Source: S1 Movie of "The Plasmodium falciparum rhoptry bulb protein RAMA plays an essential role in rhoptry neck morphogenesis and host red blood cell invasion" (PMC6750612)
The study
Rhoptries are paired, club-shaped secretory organelles at the apical end of the merozoite, the parasite form released from infected red blood cells. The authors engineered a P. falciparum line (RAMAloxP) in which rapamycin triggers DiCre recombinase to disrupt the gene for RAMA, a rhoptry bulb protein, and compare treated with untreated parasites in blood-stage culture.

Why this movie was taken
It is the control of a pair. RAMAloxP clone 9C10 parasites were mock-treated with DMSO only, so disruption of the gene was not induced. Purified mature schizonts (the multinucleated stage that forms merozoites) were mixed with fresh uninfected human red blood cells and filmed live. Single panel, differential interference contrast (DIC), no fluorescent marker. The methods give acquisition every 150 ms; the file may not show every frame. The printed clock runs from 0:00:00 to 0:08:11, apparently h:mm:ss, so about 8 min. Scale bar 5 µm.

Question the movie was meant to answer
How do naturally released control merozoites behave around neighbouring red blood cells, and what, if anything, happens to those cells?

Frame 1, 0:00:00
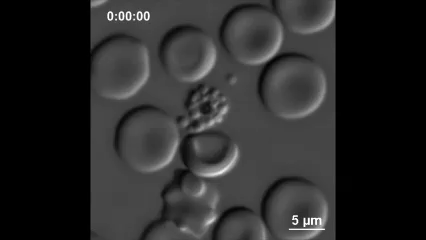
Plasmodium falciparum merozoites develop inside a red blood cell until the schizont ruptures, and each then has minutes to enter a new cell. From other work, a merozoite attaches and deforms its target, reorients apically, and releases micronemes and rhoptries. Secreted RON proteins and AMA1 form a tight junction, the actomyosin motor drives the parasite inward, and the host cell often turns spiky (echinocytosis) before recovering. RAMA is a rhoptry bulb protein; DMSO leaves its gene undisrupted here, so this film sets the baseline for these steps.

The parasites are at or very near egress. Merozoites form a tightly packed, knobbly cluster around a dark central body, probably the haemozoin left in the residual body. No smooth host-cell outline surrounds them, but DIC cannot tell me whether the enclosing membranes have already opened or are merely stretched over the parasites. One merozoite-sized body sits between the cluster and the adjacent red cell, and another lies apart, so some release may have begun.

Most neighbours are smooth discs, and the cup-shaped cell touching the cluster is also smooth-edged. One nearby cell is already crumpled and spiky with a rounded body against it; its cause is unknown, so it cannot count as a response to this release.

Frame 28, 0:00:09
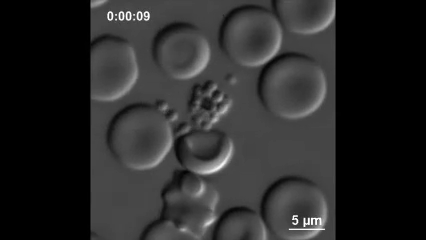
The schizont is now releasing merozoites, and the cluster is losing its cohesion. From the side facing the neighbouring red cell, one merozoite and then a second separate and move a few micrometres up to that cell's rim over several seconds, while another small group lodges between it and the cup-shaped cell. The remaining parasites spread into distinct round bodies around the dark residual body. This settles my earlier doubt: the enclosing membranes must be open at least on that side. In other work, a protease cascade involving SUB1 breaks down the vacuole membrane and the host cell's membrane and cytoskeleton.

The piecemeal exit looks more like merozoites dispersing after rupture than an explosive burst. Flow, adhesion or parasite motility could carry them; several nearby red cells also shift, so flow probably contributes. The contacted cells keep smooth outlines, with no clear indentation, entry or new spikes, so any attachment is still at an early, uncommitted stage.

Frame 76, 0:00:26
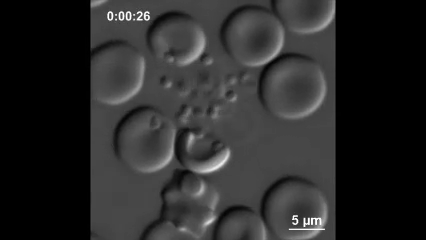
The control schizont completes egress here, and its merozoites move from release to first contact with new host cells. The packed cluster loosens, then comes apart within a few seconds around 0:00:12 to 0:00:18, so my "piecemeal" reading fitted only the first few parasites. Others have described a few merozoites leaving first, then the rest being driven out as the host membrane curls and everts. That would fit, but no such membrane is resolved here.

Dispersed merozoites now lie against or over at least three red cells. The cup-shaped cell responds most: as parasites reach its mouth, its rim becomes uneven and briefly drawn to a point, then stays distorted. This probably reflects early deformation, which in other work depends on merozoite adhesins and actomyosin force, although tilting of a cupped cell could contribute. The neighbouring cell responds weakly: a merozoite moves from its rim onto its face, and by 0:00:26 a shallow fold runs from that parasite toward the cell's centre. This is probably mild pulling or wrapping, and overlap in DIC is not entry. No new spikes have formed.

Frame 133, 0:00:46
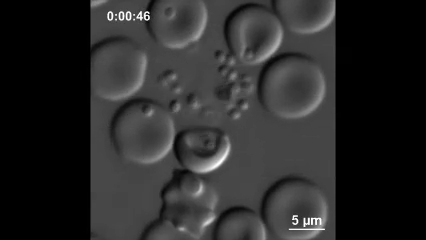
Control merozoites now deform their target cells strongly, the first active stage of invasion. One red cell, across the parasites from the cup-shaped cell, has had a merozoite at its rim for several seconds. Around 0:00:31 it folds inward at that contact, then rounds up within about 5 s, leaving a parasite-sized body on its face. From about 0:00:41 to 0:00:46 a second cell is creased, with a groove leading to the merozoite at its rim. Folds centred on a parasite suggest membrane wrapping driven by adhesins and the parasite motor, more than tilting, though both cells also shift.

In other work, a resting pause follows deformation and precedes entry (PMC4344246). The body on the first cell now has a ring-like outline, but DIC does not tell me whether it is on the surface, indenting it or already inside.

A merozoite reaches the cup-shaped cell's hollow, and its rim becomes smoother, so my "stays distorted" was premature. The neighbouring cell also loses its shallow fold by about 0:00:30 while its parasite stays, so contact outlasts that mild deformation. Many others remain near the dark residual body, and no new spikes appear.

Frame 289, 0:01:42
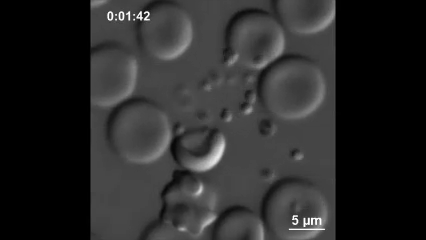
Control merozoites are sorting into transient contacts and probable invasions. The red cell that first folded inward buckles again between about 0:00:56 and 0:01:03 as a second parasite sits on it, so its earlier rounding was only a pause. By 0:01:06 it is smooth. Two bodies are visible on it around 0:01:16-0:01:19; one is then lost, and the other becomes ring-like near the edge and fades by about 0:01:38. The second creased cell relaxes by about 0:00:50. A body then moves from its rim onto its face, stays for roughly 30 s, shrinks to a ring and is lost by 0:01:30. Strong deformation, relaxation and a lingering parasite fit junction formation and entry, but sinking out of focus or detaching could look the same.

Other contacts fail: the merozoite on the smooth neighbouring cell crosses to the far rim by about 0:01:01 and is then lost, through gliding or drift. The cup-shaped cell loses its visitor and regains an even rim, then is drawn in again after new merozoites arrive. On a more distant cell, a merozoite is on the face by 0:01:26; one then appears at the rim, moves inward by 0:01:38 and settles near the centre, which is faintly disturbed. No new spikes appear; in other work, echinocytosis begins on average 31-38 s after entry (PMC4344246).

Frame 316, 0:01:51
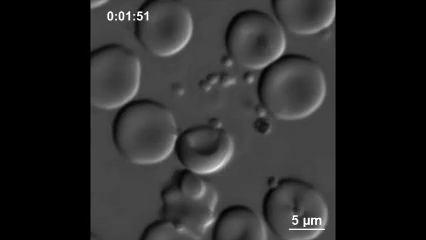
The red cell with a merozoite near its centre is now clearly deforming around that parasite. By about 0:01:47-0:01:51 the membrane beneath it deepens into a pucker with short creases running outward, and the cell's outline becomes less round. The parasite stays in the middle of the pucker, so membrane wrapping and tension radiating from the contact are the likely cause. Early echinocytosis is less likely, since the creases converge on one point and the rim has no spikes. A separate merozoite reaches this cell's rim by 0:01:49 and stays there, too late to have started the change.

The cup-shaped cell loses its notch within about a second and broadens, although one merozoite stays at its mouth and another lies where it meets its neighbour. Contact alone therefore does not sustain deformation. On the cell that was creased second, a ring-like mark appears briefly on the face around 0:01:45, and a central dimple becomes clearer. With focus shifting, that dimple may be ordinary biconcavity. Several merozoites remain free.

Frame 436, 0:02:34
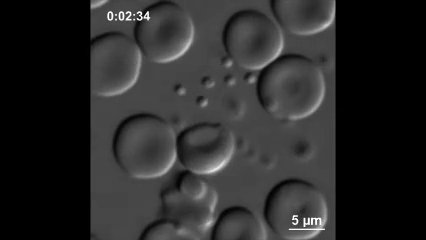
Another strong deformation now runs its course, on the red cell that had the residual body beside it. By 0:02:13 its rim buckles where a merozoite meets it; at 0:02:20 the rim is drawn to a point and the face is uneven. By 0:02:34 the cell is round again, with a parasite-sized body just inside its outline. That rapid recovery fits adhesin and motor-driven wrapping giving way to junction formation, but the body could still lie on the surface.

The puckered cell also relaxes. Its creases are gone by about 0:01:56, while the parasite remains at the centre, becomes smaller and ring-like, and fades into a faint dimple after about 0:02:09. Deformation, relaxation and a fading ring at one spot fit entry, although loss of focus could look similar. The merozoite on its rim rides inward over the edge around 0:01:54-0:01:58, moves back out by 0:02:02 and is gone by about 0:02:20, a contact that did not commit.

Contacts on the cup-shaped cell and its neighbour end without lasting deformation, while at least six merozoites remain free, several barely moving and probably settled on the glass. No new spikes appear.

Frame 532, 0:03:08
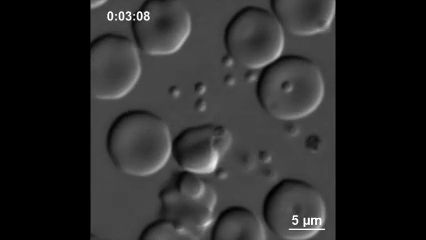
The red cells now show two responses: new deformation of the cup-shaped cell, and perhaps the first hint of echinocytosis elsewhere. From about 0:02:51 the cup-shaped cell's far flank draws in, and by 0:03:08 a sharp fold runs from a merozoite-sized body at its rim. This takes over 10 s, slower than the earlier 5 s responses. Parasite-driven wrapping is likely, but the cupped cell could also be buckling or turning. Another merozoite crosses its hollow at 0:02:51 and is gone by 0:02:56, too brief to explain the fold.

On the cell that recovered last, the body just inside its outline becomes a small ring around 0:02:40, then dims to a faint mark that stays in nearly the same place. A parasite held there, at or under the membrane, fits better than one drifting away. A new merozoite moves from this cell's rim to near the centre by 0:03:03, without deforming it.

The formerly puckered cell develops a blunt corner, and the red cell that folded first becomes distinctly angular from about 0:03:05. This could be early echinocytosis, in other work linked to disturbed osmotic balance after rhoptry secretion (PMC7644091), but crowding could also flatten edges. No distinct spikes have formed.

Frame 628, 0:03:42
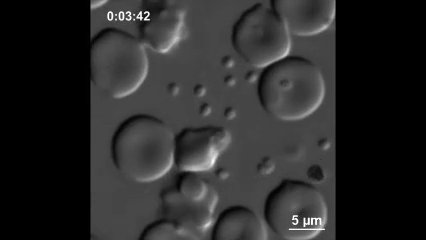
Echinocytosis is now unmistakable, so the control parasites appear to have triggered a delayed response in at least one red cell. The cell that folded first, and was only angular at 0:03:08, develops blunt scallops by 0:03:20 and projections around its visible edge by 0:03:37, while its footprint shrinks. It spikes nearly three minutes after its first fold and over two minutes after its second. Nearby cells stay round, which argues for a cell-specific trigger over a change in the medium. In other work, red cells still become echinocytes when the actin motor is blocked (PMC7644091), so spikes fit secretion but do not prove entry.

Two more cells may be starting: the formerly puckered cell's corner sharpens to a point, and the cell creased second becomes angular from about 0:03:25. That strengthens my echinocytosis reading over crowding.

The cup-shaped cell stays folded and gains corners instead of relaxing, perhaps merging deformation with echinocytosis. On the round cell that buckled last, a crescent forms by 0:03:42 close to where its parasite lodged, perhaps the border of that parasite. The later merozoite on its face looks like a small ring by 0:03:25 without strong buckling, suggesting indentation or entry, though a focus change could also explain it. Several others remain free.

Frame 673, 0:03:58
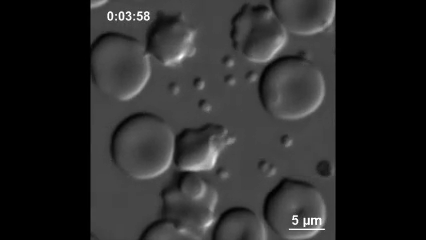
Echinocytosis is spreading to a second red cell, the one that was creased second. Angular since about 0:03:25, it scallops along one edge by 0:03:45, and within about 10 s this margin is finely crenated, with a fold crossing its face. It spikes about three minutes after its crease, so the first two cells respond in the order in which they were deformed. The first spiky cell now shows distinct spicules, while several neighbours stay smooth. The spikes probably reflect calcium entry, salt and water loss and membrane-skeleton stress after rhoptry discharge, but DIC shows only shape.

I was wrong to suggest indentation or entry for the small ring: that merozoite slides across the cell's face from about 0:03:44 and is lost near the rim by about 0:03:55. Its mobility, at roughly 0.5 to 1 µm/s, fits gliding or drift without a tight junction, and the cell stays round. The crescent on the same cell does not move with it, so the two marks are separate.

The cup-shaped cell's folded rim becomes more ruffled as a free merozoite approaches its corner, where a small projection appears by 0:03:58; this could be that parasite or a new spike. The formerly puckered cell keeps its single point.

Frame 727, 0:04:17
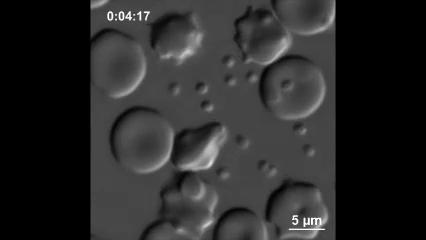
Echinocytosis now reaches a third red cell, the formerly puckered one, roughly two minutes after its earlier deformation. Its single point gives way to a flattened side by 0:04:05, then to corners and scallops on several sides by 0:04:17. The drifting residual body brushes its edge meanwhile, but the shape change continues after it leaves and extends beyond that contact. Early deformation, relaxation and then spiking in one cell fit a delayed response to rhoptry discharge, though entry remains unproven.

The first spiky cell carries finer spicules around a more compact body. The second extends its crenation to a tip near its base, while its opposite margin stays smooth, so the membrane skeleton is probably yielding unevenly.

The cup-shaped cell stays folded, but the merozoite at its corner moves away and the rim ruffles smooth, so the projection was at least partly that parasite. A merozoite appears on the face of its smooth, round neighbour across the gap by 0:04:14, without buckling it. Most free merozoites barely move.

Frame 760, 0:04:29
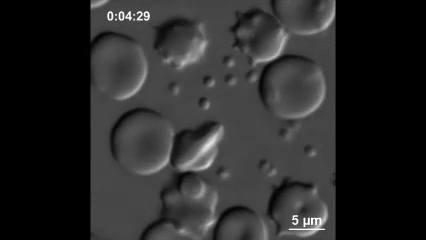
Echinocytosis deepens in the cells already affected and does not spread to a new one. The second cell's crenated margin sharpens into separate spicules by 0:04:25 and bumps rise on its face, yet the opposite margin stays smooth. The formerly puckered cell turns its broad corners into small points along one edge, which supports true spiking over passive denting by the residual body. Sharpening spicules probably reflect continuing volume loss and membrane-skeleton stress.

The merozoite on the smooth, round cell crosses its face at roughly 0.5 µm/s, nears the far rim by 0:04:25 and is lost by 0:04:27. No buckling or spikes follow, so contact alone again fails to trigger the response, although focus hides the parasite's fate.

Another free merozoite arcs several micrometres toward that cell while most others stay put. Gliding could explain this, but it blurs from 0:04:25, so drift above the glass is possible. The cup-shaped cell remains folded, its crease now a straighter ridge.

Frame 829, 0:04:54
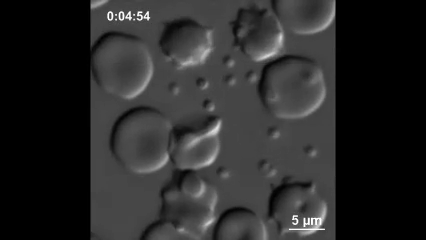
The first two echinocytes keep contracting, and the smooth, round cell across the gap may be entering the same path. By 0:04:50-0:04:54 the second cell has crowded its spicules along one side and face and narrowed, consistent with continuing water loss, yet its opposite margin is still smooth. The formerly puckered cell barely changes.

The smooth, round cell keeps the crescent that has marked it since before 0:04:00, and from 0:04:34 the mark sharpens. It holds its place on the cell, close to where a merozoite lodged after the rim buckled, while later merozoites have come and gone across the face. That persistence favours a parasite held in or under the membrane over a passing contact, although a lasting indentation remains possible. Another merozoite-like body appears across its face at 0:04:45, shifting about near the rim. The cell's outline turns slightly angular by 0:04:54, but no spikes have formed.

The cup-shaped cell swings its fold aside from about 0:04:42 and exposes a rounder flank, probably partial unfolding or turning, with no merozoite resolved driving it. Most free merozoites shift little.

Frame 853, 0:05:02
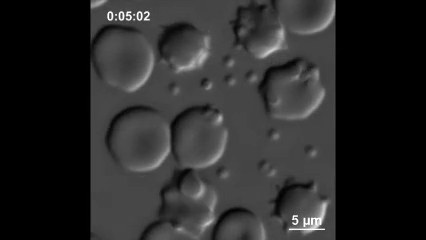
Echinocytosis now reaches the smooth, round cell across the gap, making it the fourth affected since release. Its angular outline gains corners on several sides by 0:04:58, and by 0:05:02 it is scalloped, with sharp wrinkling around the merozoite-like body on its face. The wrinkling could be fresh parasite-driven deformation, but the distant corners suggest a cell-wide change. This cell buckled around 0:02:13-0:02:20, so it too spikes more than two and a half minutes after deforming. The crescent persists, consistent with the parasite that lodged there then being the trigger.

The cup-shaped cell unfolds into a nearly round disc within about 6 s, keeping a merozoite-sized knob where its fold ended. My suggestion that its corners were merging into echinocytosis now looks wrong: this was probably a long-lived, parasite-anchored fold or a mechanically trapped cup. As it expands, its rim meets and overlaps a nearly stationary free merozoite, so new contact here need not require gliding.

The formerly puckered cell abruptly shrinks its visible footprint and shows more spicules around 0:05:00, too fast for volume loss alone, so it probably also snapped or tilted. The second echinocyte's long-smooth margin finally draws to a point.

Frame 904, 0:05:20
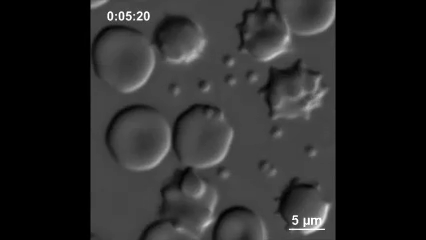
Echinocytosis now takes over the whole of the fourth cell, the one across the gap. Its scallops sharpen from about 0:05:09, and by 0:05:20 spicules ring the rim and ridges cross the face. This settles my doubt about fresh parasite-driven deformation: the response is cell-wide, probably reflecting ion and water loss with membrane-skeleton stress after rhoptry discharge. The merozoite-like body shifts across the face, looks ring-like around 0:05:12-0:05:14, then is lost among the ridges, as is the crescent, so entry stays unproven.

The cup-shaped cell stays expanded and shows two small bumps just inside its rim by 0:05:06. One lies within about 1 µm of where the stationary merozoite was when the rim spread over it, so it is probably that parasite; the other is the knob where the fold ended. The outline is slightly angular, but bumps in only these two places argue for clinging parasites over echinocytosis.

One compact echinocyte loses some visible spicules as it shifts toward its smooth neighbour, more likely by turning or defocusing than by recovering. Most free merozoites barely move, and several red cells remain smooth, again arguing against a shared change in the medium.

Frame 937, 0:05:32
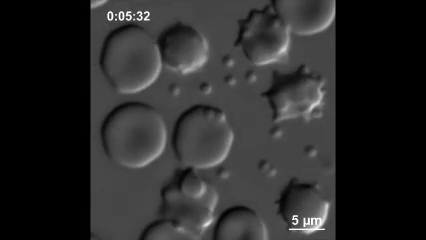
The echinocytes hold their spiky state, and no new cell clearly joins them, so the response is in a sustained phase rather than recovering. The cell across the gap still has spicules around its rim, but its transverse ridge softens from about 0:05:25 as its outline becomes blockier, probably the membrane skeleton rearranging as the cell turns. A rounded, merozoite-sized knob appears at its edge by about 0:05:27-0:05:30. This could be the body I lost among the ridges, which would argue against that parasite having entered, or just a spicule seen end-on.

The formerly cup-shaped cell keeps its small bumps in one patch without spreading them. That favours local parasites or a residual fold over echinocytosis. The compact echinocyte stays against its smooth neighbour, whose far flank flattens into a blunt corner; tilting or early shape change could do this, and no spikes confirm the latter.

Free merozoites stay nearly still while nearby red cells shift, suggesting they are stuck to the glass. In other work, merozoites lose invasive capacity within minutes.

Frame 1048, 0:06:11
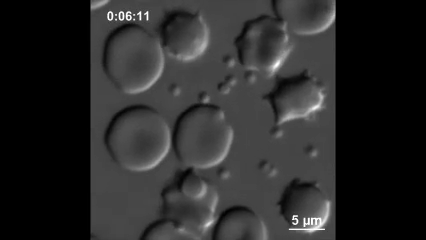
Some merozoites are still mobile or only loosely attached nearly six minutes after egress. One of the formerly cup-shaped cell's bumps crosses its rim around 0:05:58 and by 0:06:05 is a parasite sitting outside, while the margin beneath it smooths. That bump was therefore a merozoite trapped against the cell when its rim spread, not one that had entered, and this cell is not echinocytic. A second bump remains beside a shallow notch, its fate unresolved.

A free merozoite also creeps a short way to touch a neighbour by 0:06:05, and another passes over the face of an outlying smooth cell from about 0:06:03 to 0:06:07 without deforming it, so my "stuck to the glass" was too general. Slow gliding, rolling, diffusion or flow could move them.

Echinocytosis persists, but its form changes: the cell across the gap loses its facial ridge while keeping rim spicules and a small rounded knob at its edge, and the second affected cell exchanges fine spicules for broader scallops and a fold. This could be membrane-skeleton rearrangement, early softening or turning. The compact echinocyte shows rim spikes again as it moves off its smooth neighbour, supporting turning or defocus over recovery. No new cell clearly spikes.

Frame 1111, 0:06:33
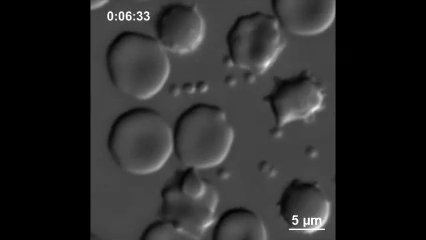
At least one merozoite is still mobile more than six minutes after egress, and contact with the formerly cup-shaped cell proves reversible. Between about 0:06:15 and 0:06:18 one parasite leaves its partner and travels roughly 2-3 µm to join the merozoite at that cell's rim. By 0:06:22 both are off the rim, beside a third, and they then stay nearly still. The partner it left barely moves, so bulk flow alone is unlikely. The pace, near 1 µm/s, is compatible with motor-driven gliding, but in other work *P. falciparum* merozoites glide at about 0.6 µm/s for only about 43 s (PMC13212327). This late, thermal diffusion of unattached, micrometre-sized parasites is at least as likely. The cell they left neither buckles nor spikes, so no committed junction seems to have formed there, while its second bump stays beside the notch.

The folded, broadly scalloped echinocyte blunts its points, its outline distinctly smoother by 0:06:33. This could be early recovery, but the cell also shifts and may be turning. The compact echinocyte shows fewer spikes as it returns to its smooth neighbour, so orientation again seems likelier than recovery. The other echinocytes stay spiky.

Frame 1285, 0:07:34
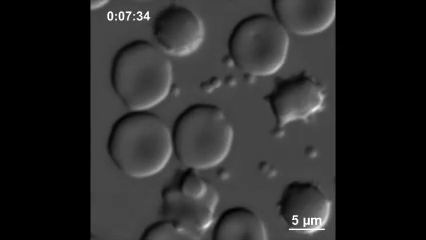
Echinocytosis now reverses in the folded, broadly scalloped red cell, roughly three and a half minutes after its crenation began. Its ridges soften through 0:06:43, its outline is nearly round by 0:07:03, and by 0:07:34 it is a smooth disc with a central dimple. Stable return of both rim and face settles my doubt: this is recovery, not turning. In other work, red cells stay spiky for 5-10 min after invasion before becoming biconcave again (PMC4344246), so this one is somewhat quick. Calcium extrusion and restored ion and water balance probably let the membrane skeleton relax. A small mark stays at one place on its face from about 0:07:11. It could be the parasite or a remaining membrane fold, so recovery still does not prove entry.

The other echinocytes stay spiky, so recovery, like onset, is cell-specific. The compact one shows only fine edge bumps even after leaving its neighbour: either rounding or defocus.

The middle merozoite of the trio joins the one beside the smooth cell's rim by 0:06:53, then moves back several micrometres to its other partner by 0:07:34. The rim parasite barely moves, which argues against flow, but such a reversal fits diffusion of a loose parasite as well as gliding. The touched cell gains a blunt corner away from the parasite but no spikes.

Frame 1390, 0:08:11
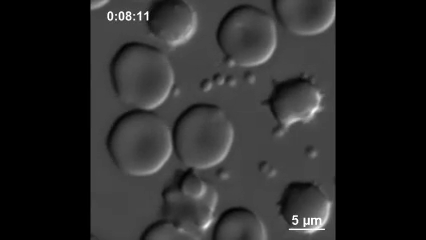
The system is settling: no new red cell spikes, and the round, dimpled discs, including the recovered one, stay smooth, so that recovery lasts. The recovered cell's small fixed mark is still faintly visible, too small to identify as a parasite. The cell across the gap remains echinocytic, but by 0:08:11 its body is rounder with finer projections, probably continued remodelling of its membrane skeleton, although it may have turned. Two other echinocytes also persist.

The two merozoites that met by 0:07:34 had overlapped, so I cannot follow which is which. One moves onto a stationary third parasite around 0:07:41-0:07:47 and draws partly back by about 0:07:51, while the other mostly shifts back and forth by about 1 µm or less. These small reversals fit Brownian jostling or tethering better than sustained gliding. A smooth cell also drifts off one stationary merozoite and over another; red-cell movement alone makes and breaks these contacts.

The formerly cup-shaped cell's notch shallows as its bump fades, through relaxation, detachment, entry or defocus. Overall, controls show deformation, delayed echinocytosis and one recovery, consistent with successful invasion, but DIC never proves entry.

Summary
A *P. falciparum* merozoite must find, grip and enter a red cell within minutes of egress. In other work, adhesins and the actomyosin motor deform the target, and rhoptry discharge then supports junction formation and often leads to echinocytosis. Here the control schizont released its merozoites by 0:00:18, and they reached several neighbours. Four red cells folded, buckled or puckered around a merozoite: the first at 0:00:31 and again at 0:00:56-0:01:03, the second at 0:00:41-0:00:46, the third at 0:01:47-0:01:51 and the fourth at 0:02:11-0:02:25. All relaxed within seconds to tens of seconds. The same four cells then spiked in the same order, from about 0:03:20, 0:03:45, 0:04:05 and 0:04:58, each roughly two and a quarter to three minutes after first deforming. The second recovered to a smooth disc by 0:07:34, while three stayed spiky or bumpy. The cup-shaped cell folded and reopened without clear spiking. About ten merozoites remained free, and the cell already crumpled at the start barely changed.

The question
Control merozoites disperse, touch red cells and provoke strong local deformation in some; those four cells later become echinocytes, and one recovers. Deformation is seen at 0:00:31-0:00:46, 0:01:47-0:01:51 and 0:02:13-0:02:34; spiking at 0:03:42, 0:03:58, 0:04:17 and 0:05:20; recovery from 0:07:34 to 0:08:11. Neighbours touched without strong deformation stayed smooth, which argues against a change in the medium. The match of cells and order ties the spikes to the earlier parasite contacts and suggests rhoptry discharge. Entry is supported but not proven: on the fourth cell, the lodged merozoite became a ring, then a faint mark and a crescent close to the same place until the cell spiked, but DIC cannot place it inside. The delay is longer than the 31-38 s from completed entry to spiking reported elsewhere (PMC4344246), partly because I count from deformation. In the paired rapamycin-treated film, red cells also fold around merozoites, but no spiky cell appears in frames sampled across 8 min. That contrast fits a role for RAMA after deformation, though it is one egress event each.

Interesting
1. The cup-shaped cell stayed folded from 0:02:51 to about 0:05:00, then reopened without clear spikes. Merozoite attachment or force might deform a cell without effective rhoptry discharge, although mechanical buckling could also explain it. Confidence is low to moderate. Film with a calcium dye and a secreted-rhoptry reporter, with and without cytochalasin D or RH5-blocking antibody.

2. The second affected cell crenated along one margin first and recovered while the others stayed spiky. Local membrane-skeleton stress and differences in ion handling between cells could explain this. I am fairly sure of the recovery, less of the asymmetry, because the cell may have tilted. Combine 3D imaging with calcium and volume dyes, and vary Gardos-channel activity.

3. About ten merozoites remained free at 0:08:11, some touching cells without effect. They may have lost competence, discharged too early or met few suitable receptors. Confidence is high that they persisted, low on the cause. Their late movements need not be gliding, since loose parasites this size also diffuse. Track labelled merozoites with a microneme-secretion reporter, and offer fresh red cells at set times.

